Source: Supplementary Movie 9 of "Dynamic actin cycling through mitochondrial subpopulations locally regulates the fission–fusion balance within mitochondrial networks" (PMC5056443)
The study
The authors use live-cell confocal imaging of cultured human and monkey cells to examine how the actin cytoskeleton and mitochondria relate to each other over time, and whether actin has a role in the shape of the mitochondrial network.

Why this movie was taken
Most of the work was done in HeLa cells, so the authors also filmed primary cells, here normal human epidermal keratinocytes isolated from neonatal foreskin. No drug treatment is mentioned. The cells express LifeAct-GFP, which preferentially labels filamentous actin (F-actin), and Mito-DsRed2, a mitochondrial matrix marker. Three panels show the same field: F-actin alone in grey (left), mitochondria alone in grey (middle), and the merge (right) with F-actin green and mitochondria magenta. Yellow arrows in some frames were added by the authors. Spinning-disk confocal, 100x objective, one frame every 10 s; the printed clock (min:sec) runs from 00:00 to 12:50. Scale bar 10 µm.

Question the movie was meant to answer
In primary human cells, how is F-actin distributed relative to the mitochondria, and does this change over time?

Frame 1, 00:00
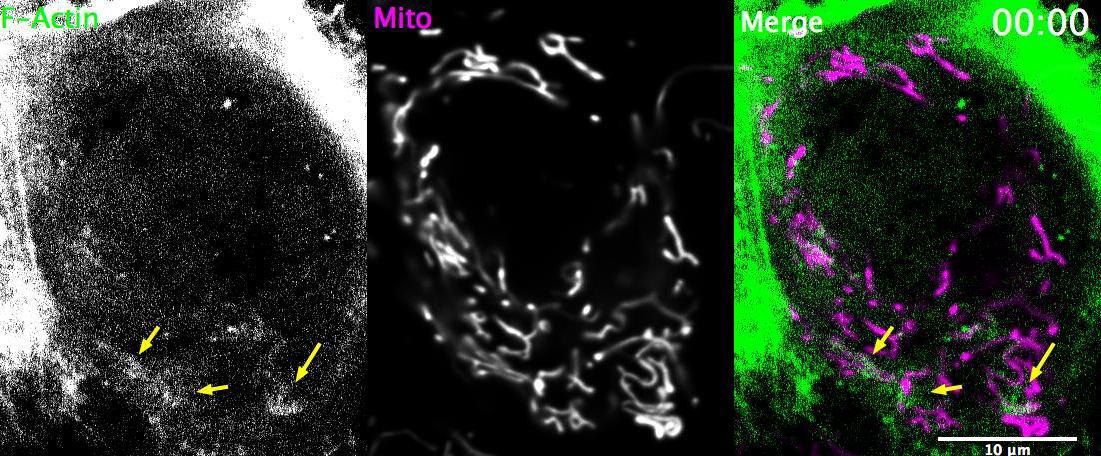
This keratinocyte keeps most of its F-actin at the cortex and in peripheral bundles, where it carries tension and supports adhesion. The LifeAct signal there is saturated, because the contrast is set to show much weaker filaments inside the cell. The mitochondria form a partly connected network of tubules and short pieces wrapped around the nucleus, the large mitochondria-free area, and are densest in the cytoplasm on one side of it. In mammalian cells generally, fusion by mitofusins and OPA1 and fission by Drp1 constantly remodel this network, and actin assembled at mitochondria by Arp2/3 or formins such as INF2 can promote Drp1-driven division.

At this moment a minor pool of F-actin is already enriched among some mitochondria. Faint LifeAct patches overlap tubules at the arrows and in a cluster beside the nucleus, while many other mitochondria, including those at the opposite end of the nucleus, show little signal above the cytoplasmic haze, which probably includes LifeAct that is unbound or on G-actin. A few compact actin spots lie away from mitochondria and may sit on endocytic vesicles. Actin therefore appears to cover a subset of the network. One frame cannot tell whether that subset is fixed or exchanged over minutes, or whether actin alters mitochondrial shape; the time series addresses the first.

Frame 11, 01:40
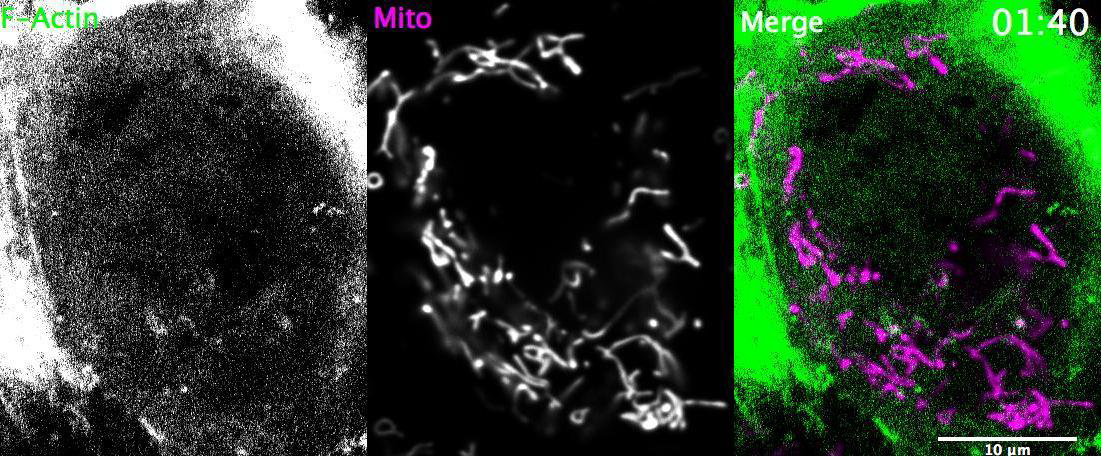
The keratinocyte disassembles the F-actin around its first set of mitochondria within about a minute, so the actin-positive subset is not fixed. LifeAct still outlines the looped tubules in the dense cluster at 00:20 but is largely gone there by 00:50. It fades more slowly along the tubules near the cortical bundle. The mitochondria remain after the actin leaves, and the cortex stays bright, so bleaching or organelle loss is unlikely. Filament turnover, perhaps by cofilin, is a plausible cause.

Weaker actin signal appears beside the nucleus, at the arrow at 01:10 and in small foci at 01:40. This could be assembly at new sites, but some signal was already there, so directed movement is not shown.

Between 00:50 and 01:40, several tubules near the cortical bundle give way to shorter pieces and dots, consistent with fission, although tilting out of focus could contribute. Elsewhere a straight tubule extends from the dense cluster, probably along a microtubule. The timing alone does not show that actin caused these changes.

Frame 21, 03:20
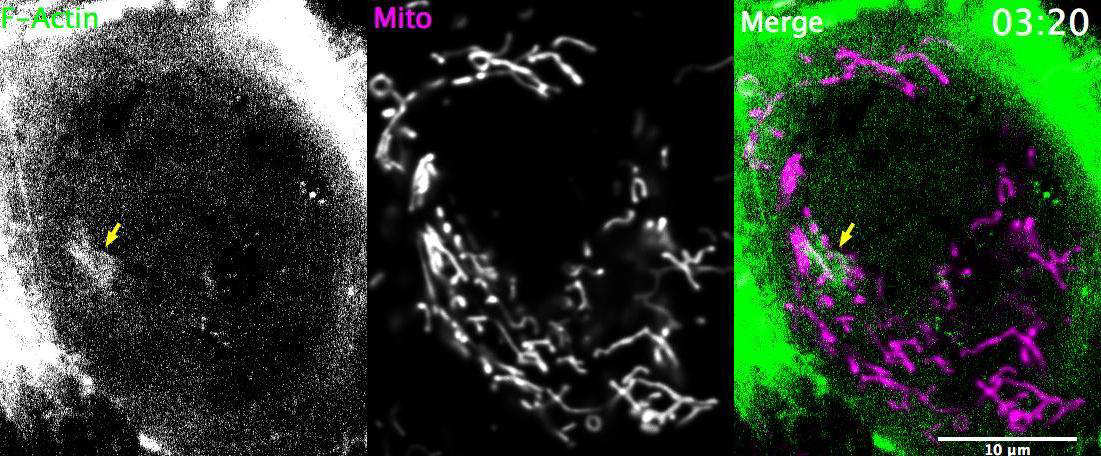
The keratinocyte now rebuilds F-actin around a group of mitochondria beside the nucleus, on the side facing the peripheral bundle. This is the cluster that carried a faint patch at 00:00 and had lost it by 00:20, so a site can be re-engaged within about two and a half minutes. The weak foci below the nucleus, still present at 02:00, fade over the next half minute. Faint LifeAct then appears along a long, straight tubule at 02:30, becomes a distinct streak by 02:50, and broadens by 03:20 into a patch over several neighbouring tubules and short pieces, shifting up the bundle side as it grows. Growth in place over tens of seconds fits local nucleation, probably by Arp2/3 or formins, though recruitment of existing filaments is possible. At 02:50 the streak runs past the tubule's end, where mitochondrial signal lay at 02:30, so actin may briefly outlast a retracted, divided or defocused segment.

Meanwhile the dense cluster that lost its actin earlier opens from a compact knot into a spread, branched network without visible actin enrichment. This could reflect fusion or simply unfolding along microtubules; the movie does not separate these.

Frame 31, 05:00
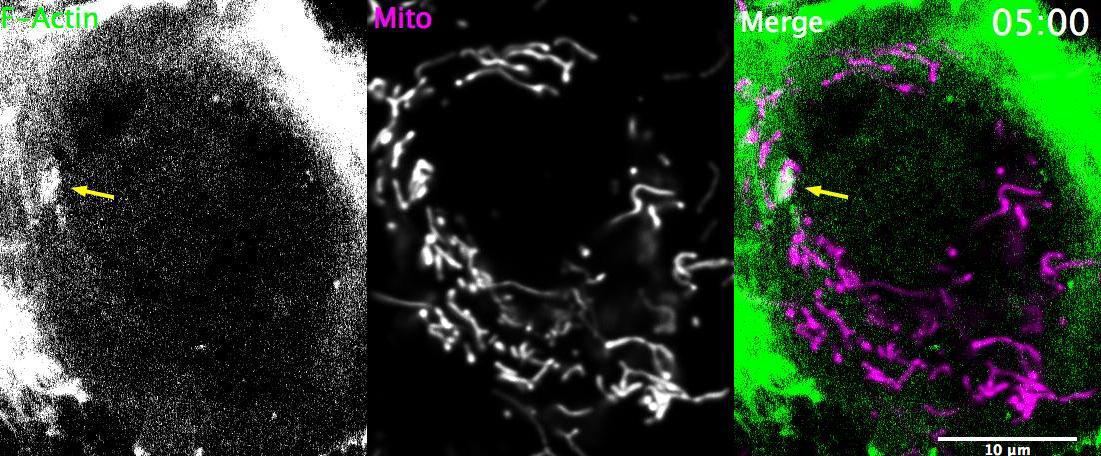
The keratinocyte dismantles the F-actin on one group of mitochondria and assembles it on a neighbouring group farther along the same side of the nucleus. The earlier patch persists through 03:50, shrinks to a short remnant by 04:10 and is essentially gone by 04:40, while its mitochondria remain. The next group, a compact clump of tubules, shows no clear LifeAct enrichment until 04:10. By 04:30 actin covers its lower part, and by 05:00 much of the clump.

Because the clump was already there without actin, the filaments have changed partners rather than ridden along with moving mitochondria. Disassembly behind and new nucleation ahead would explain this, like a travelling assembly wave, though sliding of existing filaments is not excluded.

While coated, the clump loosens into a looped tubule; this could be unfolding, partial division or tilting. The group that lost actin remains mostly short pieces, but a long, thin tubule now runs from near it beneath the nucleus, suggesting elongation or fusion, unless it simply entered focus.

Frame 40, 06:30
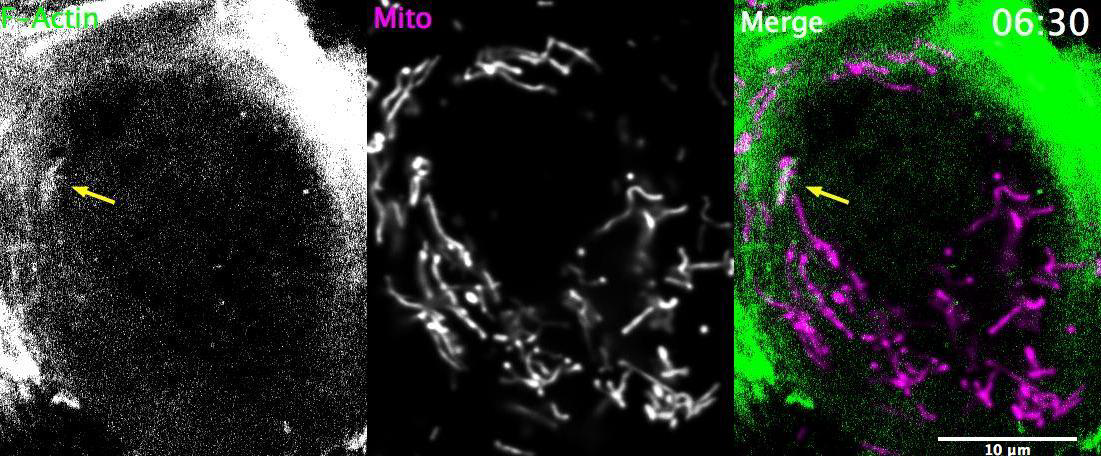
The keratinocyte takes down most of the F-actin coat on this clump but does not finish. F-actin covers most of it at 05:20 and 05:30, thins from 05:40, and by 06:20 to 06:30 is reduced to about a third of its peak, a weak streak along the mitochondria, so filament loss now outpaces assembly. The looped tubule beneath it straightens into a narrow, beaded rod as the coat fades. This may be unfolding or constriction, but division is not resolved.

The neighbouring group, which lost its main coat earlier and shows only a brief faint streak at 05:10 to 05:20, changes from short pieces into longer, roughly parallel tubules by 06:30, one reaching toward the coated clump. Fusion after actin leaves would explain this, though stretching along microtubules or refocusing could contribute.

The formerly dense cluster breaks into shorter pieces while only a thin LifeAct streak crosses it from 05:20 to about 06:10, far from the main coat. Some filaments therefore assemble there out of sequence, but no broad coat accompanies the shape change. No clear coat has yet formed on the next mitochondria ahead, which lie toward bright cortical actin, so the travelling-wave idea stays untested here.

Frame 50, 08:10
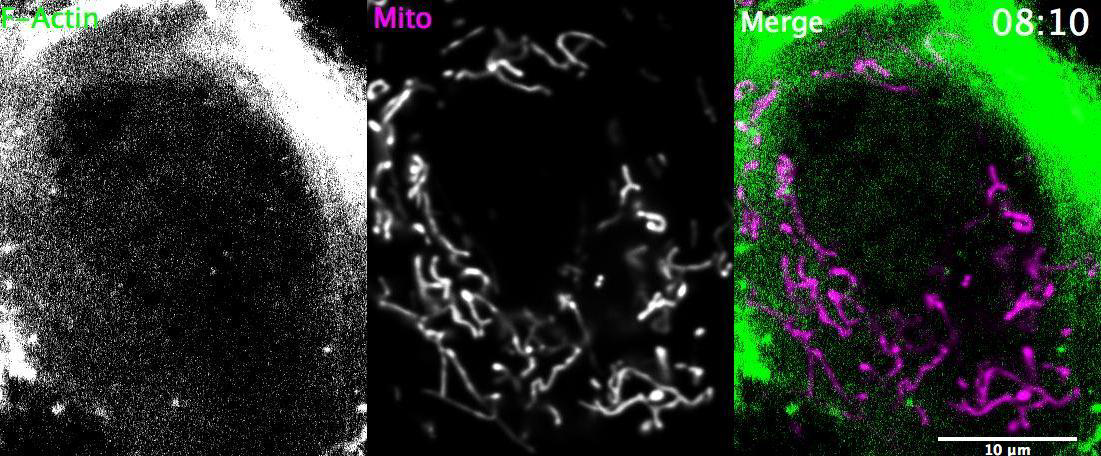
The keratinocyte holds a small pool of F-actin on the same clump for almost two more minutes, so coat plus remnant last nearly four minutes from 04:20. LifeAct partly recovers along the clump at 06:50 and 07:00, gathers into a short patch at its lower end by 07:20, weakens by 07:50 and is no longer distinct at 08:10. Renewed nucleation probably offsets disassembly for a while before turnover wins. The clump stays in place and recurls from a rod into a knot, with no clear division.

Away from this patch, mitochondria remodel without visible actin coats. Short pieces beneath the nucleus give way to longer, curved tubules, and the formerly dense cluster becomes branched with long arms, consistent with fusion, though unfolding or refocusing could contribute.

No distinct new coat appears ahead, around the end of the nucleus beyond the clump. Mitochondria there lie beside or beneath bright cortical actin that could hide one, so the travelling-wave idea remains unsupported rather than excluded.

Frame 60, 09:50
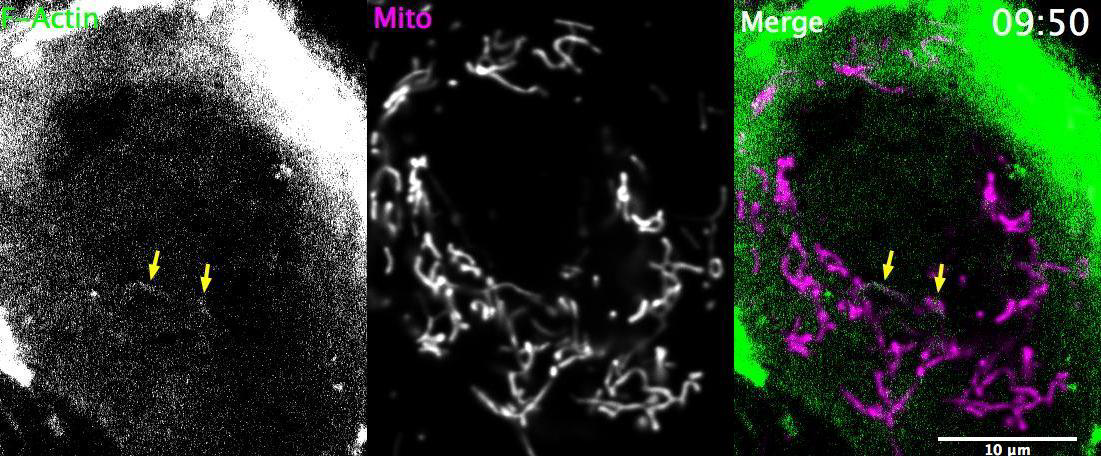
The keratinocyte restarts F-actin assembly on mitochondria after a lull, now on the side of the nucleus opposite the clump. No distinct coat is visible at 08:30 or 08:40. Weak LifeAct then appears abruptly at 09:00 on a small group of mitochondria between the nucleus and the broad cortical band, a site with no coat earlier in the movie, and fades to background by 09:50. The clump on the bundle side stays bare. A faint streak also forms beneath the nucleus at 09:30, and by 09:50 thin actin signals follow mitochondria at two places there.

The first coats climbed the bundle side toward the end of the nucleus that is covered by cortical actin, so actin emerging on the other side is what a wave circling the nucleus would do. In HeLa cells such a mitochondrial actin wave depends on Arp2/3 and the formin FMNL1 (PMC11076292). The middle of the route was not seen here, and independent local nucleation would look the same. Renewed actin beneath the nucleus, which lost its weak foci around 02:30, does show repeated recruitment.

Tubules beneath the nucleus had already broken into shorter pieces by 08:40, and a long, thin tubule along the nuclear edge was present by 09:00. Actin reaches that tubule only later, so visible coating did not precede these changes.

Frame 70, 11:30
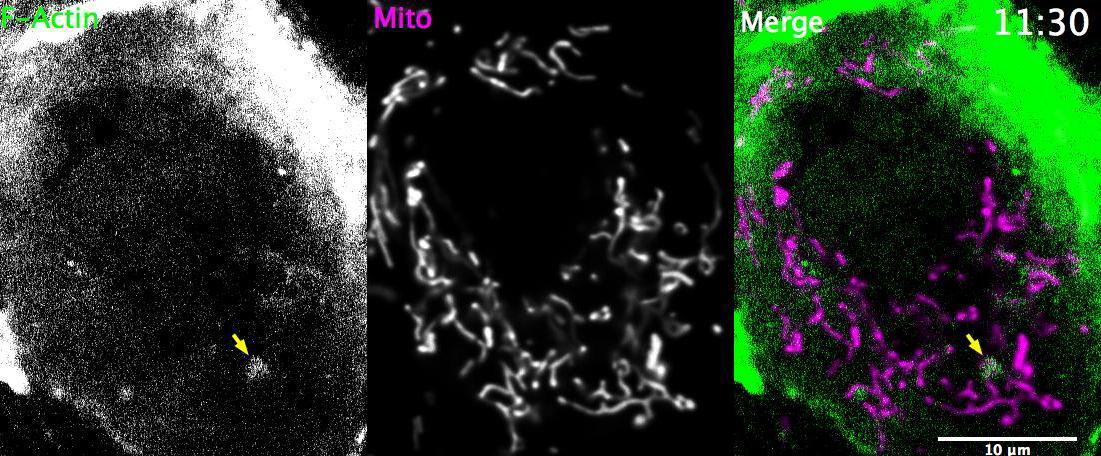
The keratinocyte shifts its mitochondrial F-actin from beneath the nucleus to the side facing the broad cortical band, opposite the bundle side that was coated first. Actin beneath the nucleus strengthens by 10:10, following a thin tubule and spreading along curved mitochondria below it, then drops sharply between 10:20 and 10:30, although the tubule is still there. New LifeAct appears on a small loop near the cortical band at 11:00 and at three sites on this side by 11:10. By 11:30 it is diffuse over the upper group and concentrated in a compact patch among tubules farther down. A separate faint spot sits on looped tubules at the bottom of the network. Fast disassembly followed by local nucleation would explain this, though filament transport remains possible.

The early foci beneath the nucleus were followed by coats on the bundle side, whereas this time actin beneath the nucleus is followed by coats on the opposite side. The direction is therefore not repeated, and simultaneous patches show no single clean front, so several assembly sites are probably active together.

Mitochondria near the new actin become shorter and more curled by 11:30. Some were already dividing up or moving before visible coating, so actin-driven fission is not established.

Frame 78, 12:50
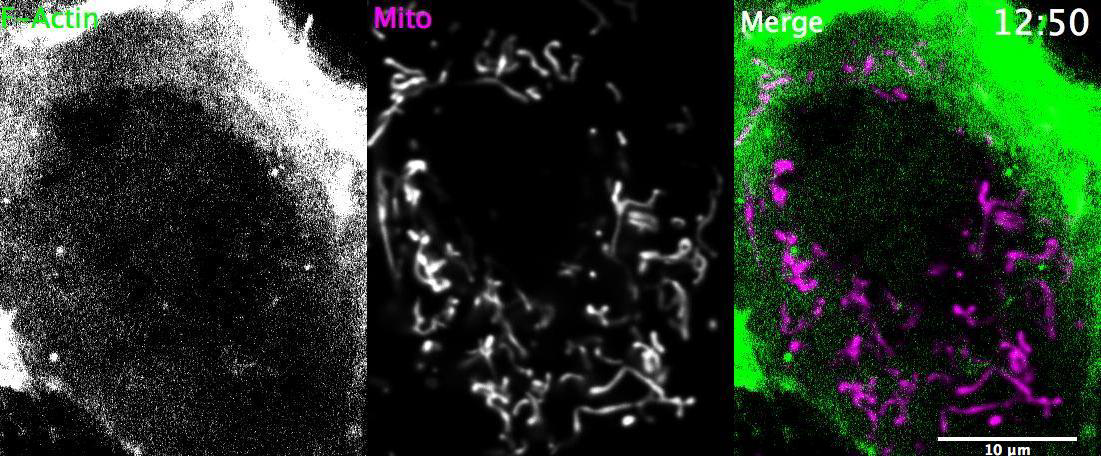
The keratinocyte continues to exchange F-actin among mitochondrial subsets, at several sites at once. The compact patch persists to 11:50, leaves only a faint arc on its tubule at 12:00 and is gone by 12:20. Looped tubules at the bottom of the network carry a brief coat, clearest at 11:50 and lost by 12:00. On the side facing the cortical band, the diffuse signal gives way to a sharp, forked streak along a tubule at 12:00, which weakens by 12:20 and is largely lost by 12:40. A faint new streak beside a thin tubule at 12:40 is still just visible at 12:50, so cycling has not stopped. The lower patch vanishing while actin sharpens above it argues against a single one-way front here.

The streak coats the upper part of a beaded mitochondrial chain. Its upper and lower parts are apart at 11:40, nearly meet at 11:50 as actin arrives, are joined at 12:00 and 12:10, thin at the join by 12:20 and are apart again by 12:30, after which the lower part folds into a knot. This could be brief fusion followed by fission under actin, or two mitochondria that only touched. Short pieces that lost the compact patch look joined into a wavy tubule by 12:10, consistent with fusion.

Overall, mitochondrial F-actin is transient and partial; without perturbation, the movie cannot show that it drives mitochondrial shape.

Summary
This keratinocyte keeps most of its F-actin at the cortex while a small, short-lived pool assembles on subsets of mitochondria. At 00:00 LifeAct marks tubules in the dense cluster, beneath the nucleus and in a cluster on the bundle-facing side. The dense cluster loses it by 00:50 and the foci beneath the nucleus by about 02:30. A coat then re-forms on the bundle-facing side, spreads by 03:20 and is gone by 04:40. A neighbouring clump farther along, present beforehand without enrichment, gains actin from 04:20 and loses its last remnant by about 08:10. After a lull, weak actin appears at 09:00 on the opposite side of the nucleus, beneath the nucleus from 09:30 to 10:20, and from 11:00 again on the opposite side, facing the broad cortical band. Only a faint streak remains at 12:50. Because mitochondria persist before and after coating, local nucleation and rapid disassembly probably explain the cycling, though filament transport is possible. Throughout, mitochondria shorten, elongate and branch, consistent with fission, fusion and movement, often without visible actin.

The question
F-actin is enriched on only a few mitochondria at a time, and the subset changes within tens of seconds to minutes. The movie answers this clearly for one cell in one plane: compare 00:00, 03:20, 05:00, 09:10, 10:10, 11:30 and 12:00. It answers only partly how the enrichment moves. Between 02:50 and 05:10 neighbouring groups are coated in turn and the coat advances along the bundle side at about 3.4 µm per minute, close to the 3.7 µm per minute reported for the interphase mitochondrial actin wave in untreated cells (PMC11076292). Its appearance on the opposite side at 09:00 fits a wave that circled the nucleus, but cortical actin hides the route, and the later simultaneous patches do not form one clean front. Whether actin shapes mitochondria is not answered. The chain on the cortical-band side joins and parts under actin between 11:50 and 12:30, but other changes occur without visible actin, and nothing was perturbed.

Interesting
First, actin returns to sites it has left: the bundle-facing cluster is coated at 00:00 and again by 02:50, and the region beneath the nucleus near 01:50 and again near 10:00. The two intervals differ greatly, so a fixed period or refractory time is not shown. Confidence in the returns is moderate and in any rhythm low; longer volumetric imaging and autocorrelation at each site would test it.

Second, coats differ in lifetime: the actin beneath the nucleus is strong at 10:10 and mostly gone by 10:30, and the streak on the chain lasts about half a minute, whereas the clump keeps actin for nearly four minutes, with a partial recovery near 06:50. Local nucleator or cofilin activity, or mitochondrial state, might set this. I am moderately sure of the difference, not its cause. Imaging Arp2/3, cofilin and a membrane-potential dye, with CK-666 to block Arp2/3, would help.

Third, the peripheral bundle on the clump's side weakens from 00:00 to about 07:00 and stays low, while the broad cortical band on the other side brightens and spreads inward. The cell may be rebuilding its cortex from one side to the other, or tilting through focus; a link to mitochondrial actin is speculation. Confidence is low because the signal is saturated. Unsaturated z-stacks with an adhesion marker would separate these.

